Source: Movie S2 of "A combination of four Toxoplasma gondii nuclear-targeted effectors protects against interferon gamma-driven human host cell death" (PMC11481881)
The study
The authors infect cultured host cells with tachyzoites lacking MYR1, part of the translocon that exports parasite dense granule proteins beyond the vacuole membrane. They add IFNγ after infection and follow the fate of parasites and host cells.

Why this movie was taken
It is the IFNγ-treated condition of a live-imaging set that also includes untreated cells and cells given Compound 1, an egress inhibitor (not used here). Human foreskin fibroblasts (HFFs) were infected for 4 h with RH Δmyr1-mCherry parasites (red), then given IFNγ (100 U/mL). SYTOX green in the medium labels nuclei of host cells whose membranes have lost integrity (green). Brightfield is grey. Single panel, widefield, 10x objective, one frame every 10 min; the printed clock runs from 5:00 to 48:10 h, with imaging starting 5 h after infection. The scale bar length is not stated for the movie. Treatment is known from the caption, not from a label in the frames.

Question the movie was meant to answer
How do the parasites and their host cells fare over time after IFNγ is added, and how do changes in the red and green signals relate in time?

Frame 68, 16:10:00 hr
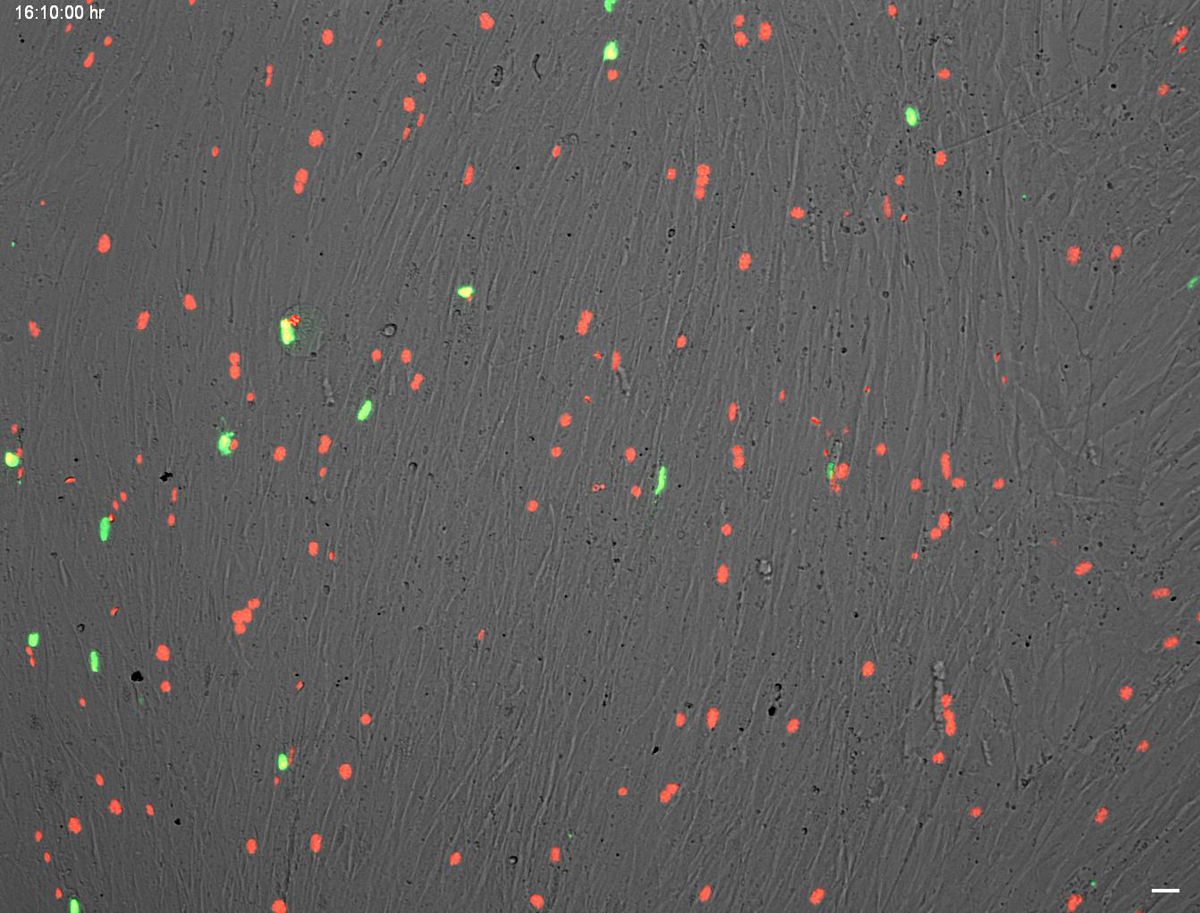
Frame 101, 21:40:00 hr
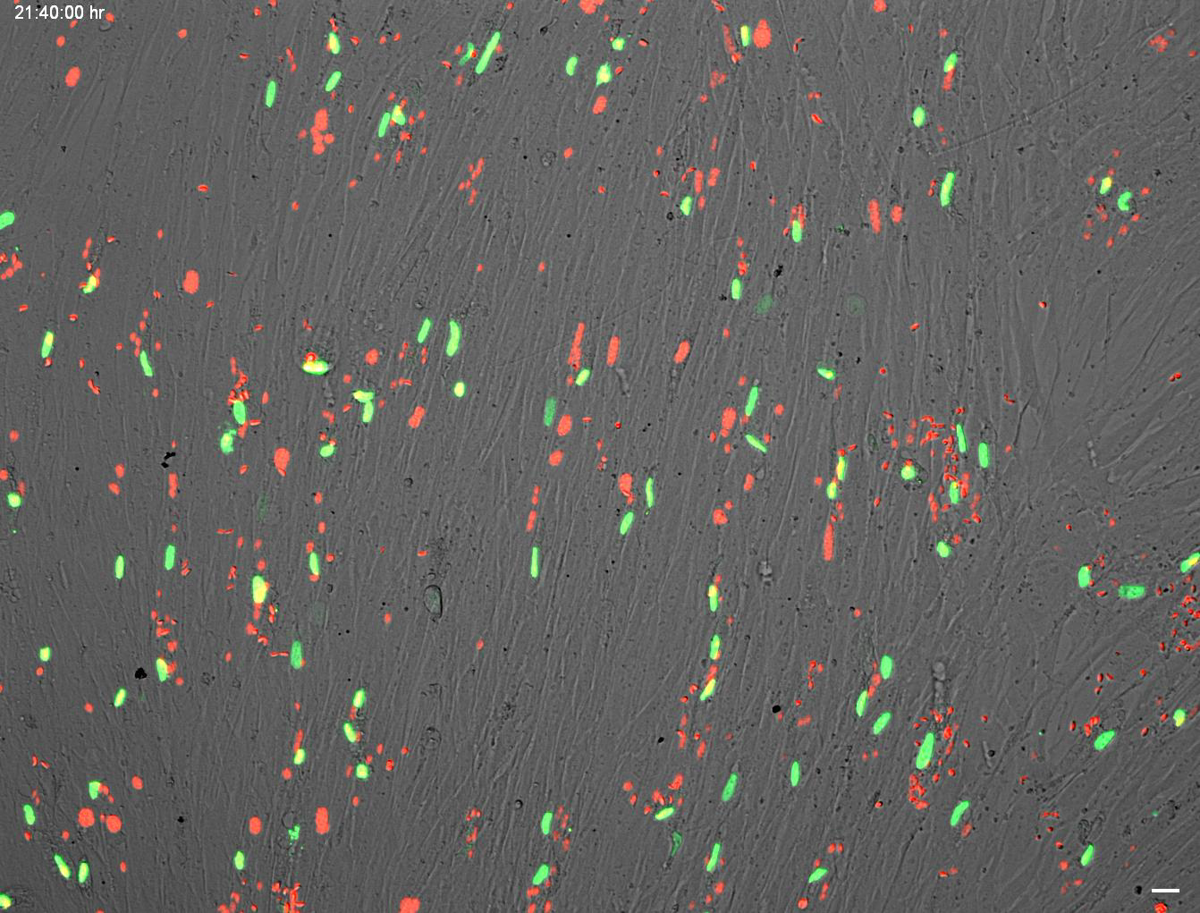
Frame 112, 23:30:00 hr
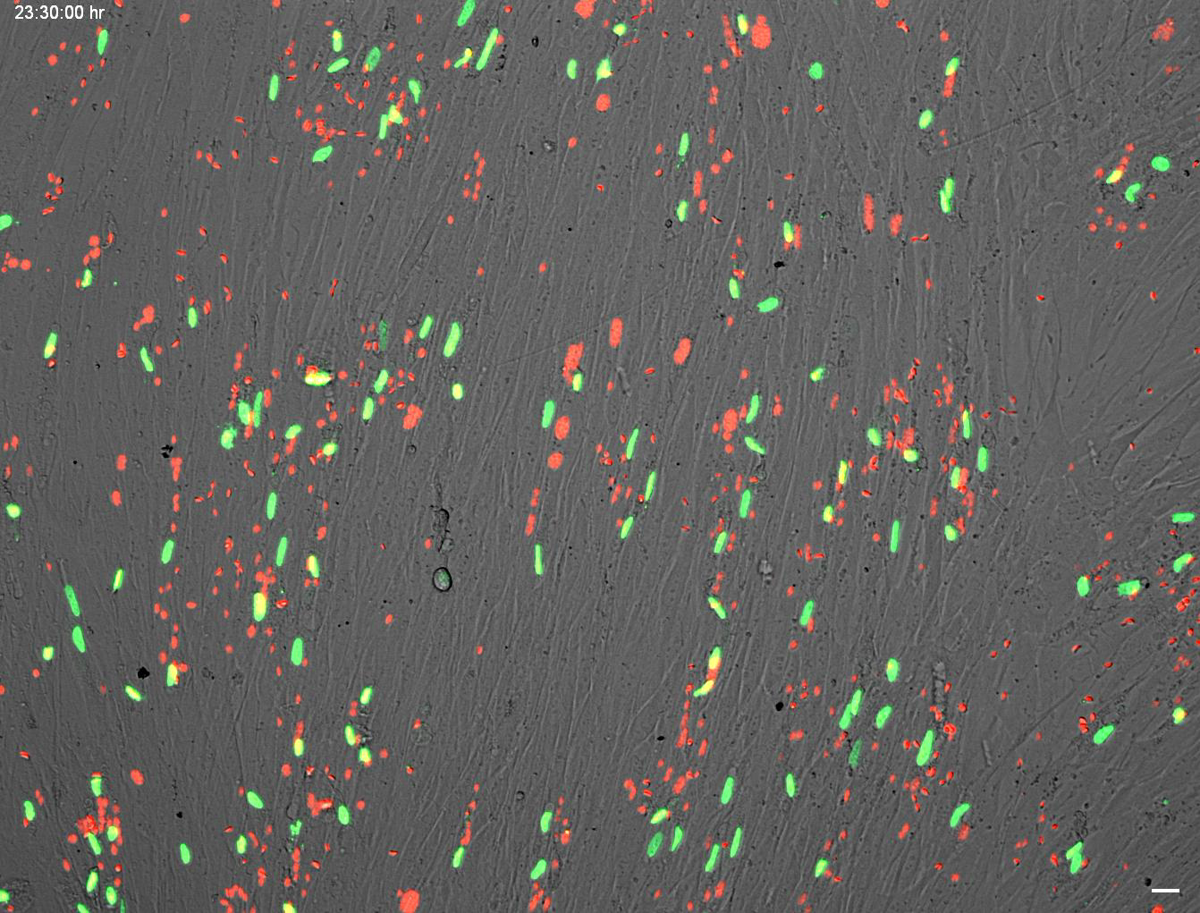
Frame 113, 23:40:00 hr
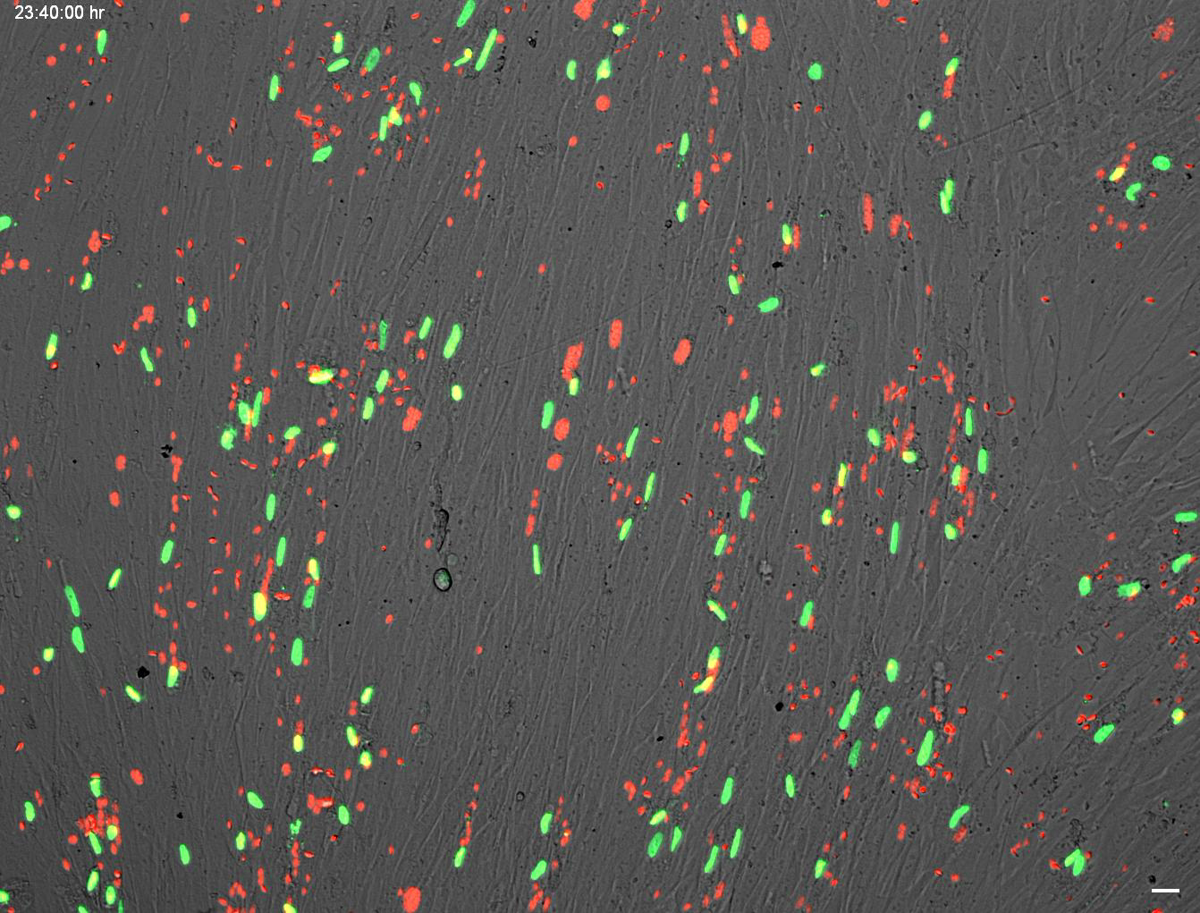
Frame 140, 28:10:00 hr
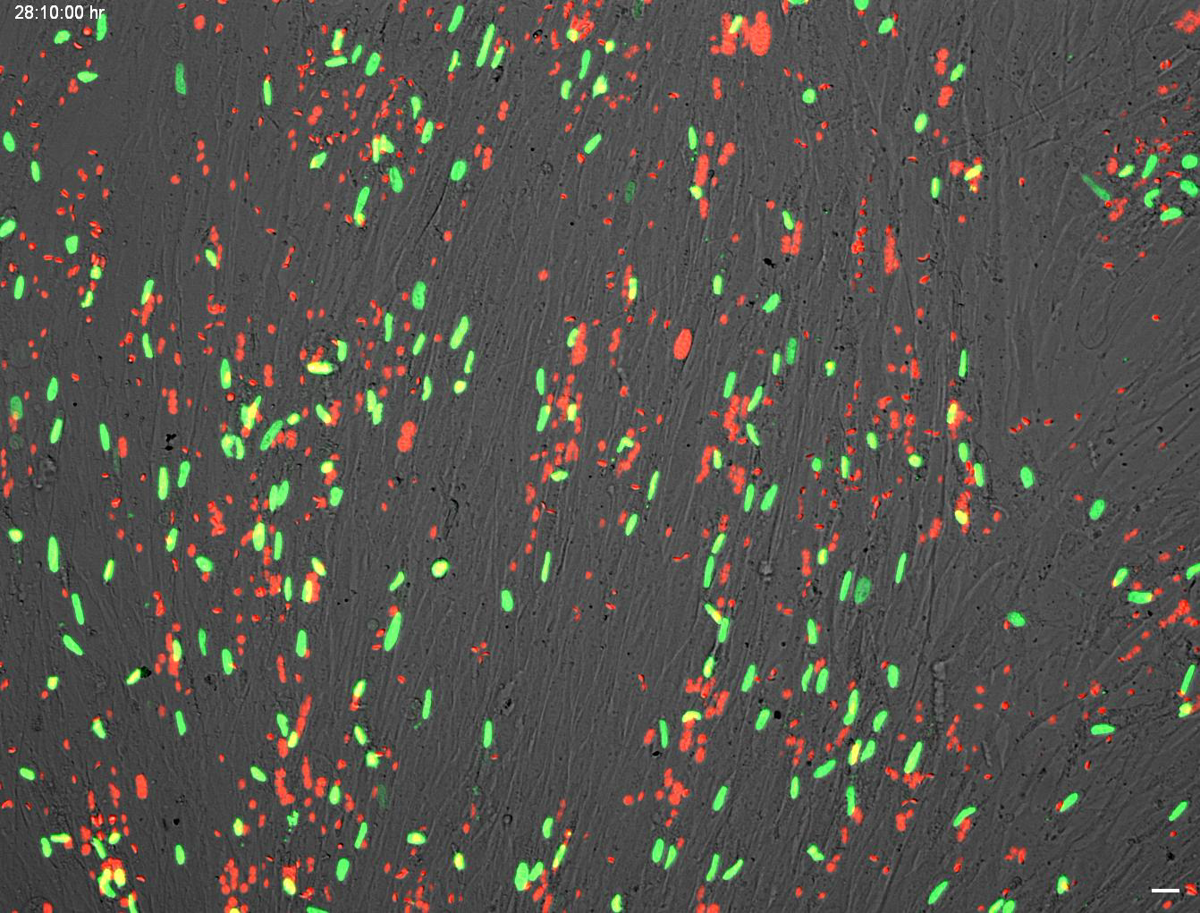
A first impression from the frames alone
Abrupt early wave in which vacuoles scatter first and host nuclei take up SYTOX in the same frame or just after. Frames: after about 10 h with almost no host death, compact mCherry vacuoles break into slim, separate parasites within one 10 min interval from about 15:20. A neighbouring fibroblast nucleus usually becomes SYTOX-positive in that frame or 10-20 min later. Known: RH tachyzoites usually rupture their host later, and Δmyr1 parasites cannot export TgIST. Inference: once IFNγ-induced genes have acted for many hours, the host makes the parasites leave, and egress does most of the killing. This reverses the simple idea that IFNγ kills the cell and so frees the parasite. The trigger is unknown; candidates are nutrient or tryptophan loss, vacuole damage, ion change, or a host leak too small for SYTOX.

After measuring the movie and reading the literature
Parasites burst out first, then host dies
In one movie of interferon-treated human cells, Toxoplasma parasites that cannot export effectors burst out about 12 hours earlier than in untreated cells and the host nucleus usually stains as dead within about 10 minutes, but the paper already reports this and the same order occurs in untreated cells.

What cannot be settled comes first: with 10 min frames and no leak or calcium reporter, the movie cannot show what makes the parasites leave, nor exclude a small earlier leak of the host.

The sighting itself is real. For ten hours almost no fibroblast dies. Then compact Δmyr1 vacuoles break into slim separate parasites, each within about one frame, and a neighbouring nucleus takes up SYTOX. Of 43 strict scatters, 40 had a matching nucleus, and in 37 green came in that frame or later. By eye, one of the three exceptions was mistimed, one followed another vacuole beside the same nucleus, and one remains a possible SYTOX-first case; at least one scatter had no stained nucleus within 40 min. Shuffled times drop the association from 38 to 12.6 of 51 nuclei, though 13 of the 51 had no nearby first-round loss. 'Abrupt' fits single vacuoles; the wave lasts 9-10 h.

The controls narrow the meaning. Untreated vacuoles open about 12 h later and much larger, yet SYTOX again comes in the same frame or the next in 16 of 17 matched cases. Scatter-first is therefore how egress looks at this sampling; IFNγ changes its timing. Compound 1 removes strict scatters, but IFNγ with Compound 1 still leaves about 50 dead nuclei against 17 with Compound 1 alone. There, 21 of 29 nuclei show visible host change before SYTOX; with IFNγ alone, 5 of 38 sites change before scatter. So exit is probably the immediate killer in the early wave, while IFNγ also sets infected cells on a death path that does not need exit. 'Egress does most of the killing' is only half supported. That parasites leave because they sense this path is inference.

The paper says this. It states that egress preceded SYTOX uptake and that parasites ruptured viable hosts, pictures it in Fig 1E and in three more cell lines in Figs S3-S5, and reports about 60% death with egress blocked. Its inhibitors and tryptophan gave no rescue. Earlier cases of premature egress differ in that Compound 1 protects, a contrast the authors draw for both the primed-cell and RARRES3 results.

One discrepancy is left: the paper plots complete egress by 19 h, but about half of the tracked vacuoles in this movie are intact at printed 19:00. The cause is unknown and does not alter the conclusion. Confirmed, published, low interest.

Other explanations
1. Host membrane leaks first, below SYTOX detection. For: 10 min sampling; one unresolved SYTOX-first case; death without egress; with an earlier baseline (3-4 h before scatter), 5 of 38 nucleus sites show raised brightfield texture in the last 30 min, although 0 of 38 do against the nearer baseline. Against: median green flat until scatter. The same texture measure finds change before SYTOX in 21 of 29 clean first-time nuclei near parasites under IFNγ + Compound 1, so it can detect visible dying. An ion leak is not excluded. About 25-30%.
2. Egress alone kills everything. Against: IFNγ + Compound 1 deaths (paper about 60%). About 10%.
3. Slow SYTOX filling makes simultaneous events look ordered. Contributes to the lag, about 20%; cannot produce the 12 h advance.
4. Neighbour mismatch. Explains 1-2 of the 3 exceptions but not 38 of 51 vs shuffled 12.6. Under 3% as the whole account.
5. Tryptophan loss. Against: added tryptophan did not lower LDH release. Under 10%; other nutrients untested.

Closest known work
Nearest: PMC11481881 (source, opened): same observation, same inference, and the Compound 1 control. Left as new: only the lag counts, chance test, and the movie-versus-Fig 1F timing mismatch.
PMC8789288 (passages read): RARRES3 expression causes premature PKG-dependent egress; Compound 1 prevents host death. Same eviction idea; differs since Compound 1 protects.
PMC10128063 (passages read): loss of GRA66/GRA70 gives more host death in IFNγ-primed HFFs, prevented by Compound 1. Differs in gene, IFNγ before infection, LDH readout. Its cited earlier work (ref 31) was not found open.
PMC10373997 (passages read): MYR1/MYR3 and GRA57/70/71 needed in IFNγ-treated HFFs; says how IFNγ induces early egress is unknown.
PMC8789315, PMC4534117, PMC5703069: listed only, not opened.

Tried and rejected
- Whole-frame scatter detector: rises with crowding and fires on reinvaded parasites; replaced by tracked first-round vacuoles.
- All tracked ends as egress: rejected, 43 of 107 strict.
- Lag as IFNγ signature: rejected, untreated 0-10 min too.
- First claim of '0 of 38 host change before scatter': weakened to 5 of 38 with an earlier baseline.
- First Compound 1 comparison (31-38% of 39 nuclei) included fragments of dead cells; replaced by 29 first-time nuclei.
- Simple 5 h clock shift for Fig 1F: untreated movie does not shift likewise.
- Late nuclei (425 green tracks vs 108 vacuoles by frame 200) follow reinvasion and were left out of the lag test.

